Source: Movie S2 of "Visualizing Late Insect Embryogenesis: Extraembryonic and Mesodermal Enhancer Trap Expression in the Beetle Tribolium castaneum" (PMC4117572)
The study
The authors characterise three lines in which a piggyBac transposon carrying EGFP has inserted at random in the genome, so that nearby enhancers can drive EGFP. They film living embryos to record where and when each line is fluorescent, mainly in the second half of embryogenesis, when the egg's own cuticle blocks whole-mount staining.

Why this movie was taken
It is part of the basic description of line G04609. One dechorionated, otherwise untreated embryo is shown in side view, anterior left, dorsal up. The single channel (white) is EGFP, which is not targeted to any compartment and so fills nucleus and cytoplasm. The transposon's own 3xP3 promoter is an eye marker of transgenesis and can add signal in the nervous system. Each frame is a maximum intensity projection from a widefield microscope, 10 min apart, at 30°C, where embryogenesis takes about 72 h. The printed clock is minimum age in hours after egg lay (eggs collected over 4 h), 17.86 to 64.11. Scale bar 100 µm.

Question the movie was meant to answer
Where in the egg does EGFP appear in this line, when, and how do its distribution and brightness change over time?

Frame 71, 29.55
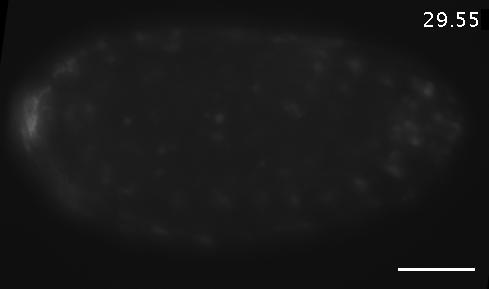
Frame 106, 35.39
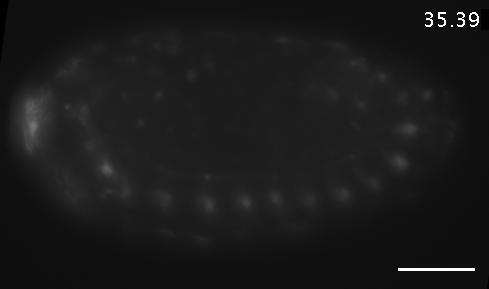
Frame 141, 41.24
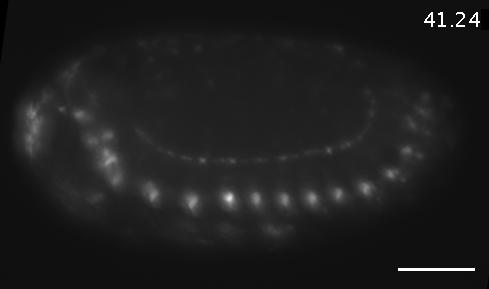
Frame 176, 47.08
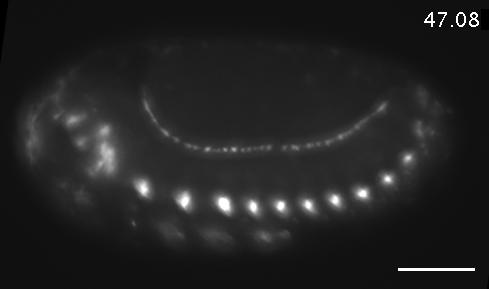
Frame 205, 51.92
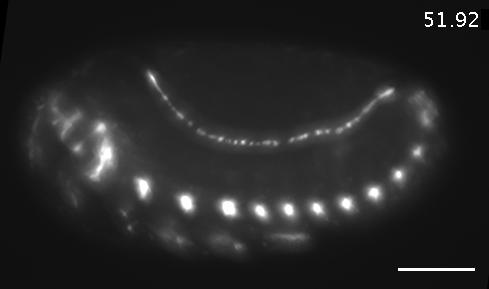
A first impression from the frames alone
A discrete anterior-pole membrane patch builds up, turns granular, frays and dims hours before the anterior rim is lost. Seen: the cap is the brightest signal in the egg at 28-36 h, finely streaked. It turns granular by about 39 h, breaks into strands by 44-47 h and dims to a faint rim by 52 h. That rim vanishes around 52.8-52.9 h (notes), as the body shifts abruptly. Established: in Tribolium the membranes open near the anterior-ventral end (PMC4786423). Inference: the cap may be a regionally specialised membrane territory close to the future opening, and its change in texture over about 10 h could be preparation for rupture (cells spreading, thinning or dying). The notes treat the fading as a drop in expression or spreading and do not link it to a rupture-competent zone. The cap sits at the pole and may not coincide with the tear.

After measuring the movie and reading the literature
Front-end membrane glow fades before beetle egg opens
In the one beetle egg filmed, a bright patch of the outer membrane (serosa) at the front end brightens until about 38 h and then fades along with its neighbouring membrane before everything is swept onto the back; its sudden granular look is mostly a focus shift, and nothing ties the fading to where or when the egg membranes tear.

The claim fails or lacks its key tests. The tear cannot be located in this side view at 10-min intervals, there is one embryo, and the fading is not special to the patch.

A Tribolium embryo lies inside two membranes, an inner amnion and an outer serosa, which tear near the front of the egg and withdraw onto the back. The first reader saw a bright patch at the front pole build up, turn granular, fray and fade before the tear, and asked whether it marks a zone preparing to rupture.

The patch is real. Its mean brightness rises more than threefold from 18 h and peaks at about 38 h, then falls by roughly 40% by 52.4 h. The neighbouring membrane rim outside the patch falls just as far, to 0.51 of its 38-40 h level, the same as the patch. The strip just below the patch first brightens, so some signal is redistributed or comes from the head.

The granular change is mostly not biology. Between frames 120 and 121, sharpness rises in 7 of 8 regions, including muscles and legs, and out-of-egg blur drops. The paper's intensity plot for two other lines has a gap near 38 h in both curves, which fits an irregularity in the recording, though the Methods do not mention one. Strands are visible later, but normalised texture falls while the patch dims. It does stay above the pre-step level, so a small true change is possible.

The end is ordinary withdrawal: between 52.6 and 53.3 h the rim signal is lost and a bright mass appears on the back.

The source paper marks this patch as serosa in the figure linked to this movie and says the line is not expressed in the amnion. A later study places rupture competence in an anterior-ventral cap of amnion cells, finds the serosa above uniform, and sees no change in brightness or area in the opening cells beforehand. The G04609 patch sits at the pole or slightly dorsal. In the single other movie, a different line, the anterior serosa loses only 10-14% and keeps its texture until 30 min before rupture, but that movie is too short to test a 15 h fade.

The idea of a serosal asymmetry near the rupture site is already printed in the source paper. Waning serosal signal before rupture is plotted there for line G12424 (n=8), whereas KT650 (n=10) rises.

What remains is an undescribed slow fade of anterior serosal signal in one embryo. Its cause is untested: expression, protein turnover, bleaching and geometry are not separated.

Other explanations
1) Cap = rupture-competent territory preparing to tear, about 0.04. For: near the front; the source paper says serosal asymmetries roughly match the rupture site; the loss at frame 210 begins in the anterior rim sectors that include the cap, while 201-230 degrees is unchanged. Against: serosa, not amnion; the cap is at the pole or slightly dorsal, the published zone is anterior-ventral; fade not cap-specific; amnion cells at the opening unchanged before rupture in published imaging.
2) Spreading, thinning or a shifted edge-on view, as a contributor, about 0.35. For: rim profile widens and the sector below the cap first rises. Against: head signal overlaps; the integral also falls by a third.
3) Photobleaching, as a contributor, about 0.3. For: 46 h of filming, broad fade. Against: muscles and heart brighten here and KT650 rises under the same kind of filming (Fig. 1H), though both presumably keep expressing.
4) Autofluorescent shell or cuticle, under 0.02. The signal leaves with the membrane.
5) Embryonic head tissue as the main source, about 0.03. The patch is on the outermost rim and goes at rupture while the head stays; late overlap is real.

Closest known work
PMC4117572 (opened; source, nearest for the patch): same line, same patch called serosa, same remark that the asymmetry lies near the rupture site; differs in not describing its fade. PMC4786423 (opened; nearest for rupture): anterior-ventral competence zone of rounder, brighter AMNION cells in line HC079, serosa uniform and following minutes later, abrupt onset; same end of the egg, different tissue, and it speaks against gradual preparation. PMC3828757 (passages opened): wild-type withdrawal begins with serosal rupture under the head. PMC11274815 (passages opened): no equivalent subregionalization seen in wild-type serosa. Left as new: only an undescribed slow fade of anterior serosal EGFP in one G04609 embryo.

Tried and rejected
Repeated or spliced frames: none evident before rupture. XY drift as the cause of the texture step: cap shift under 0.2 px. A flat dorsal-edge box as a control: withdrawn as evidence of a cap-specific fade because it is mostly haze; the neighbouring rim sectors fade as much as the cap. Locating the tear: not possible at 10-min sampling. Rim widening as proof of cell spreading: rejected, head signal overlaps. A check failed with a script error and was rerun as a check. Searches in checks found no paper linking an anterior serosal patch to rupture.

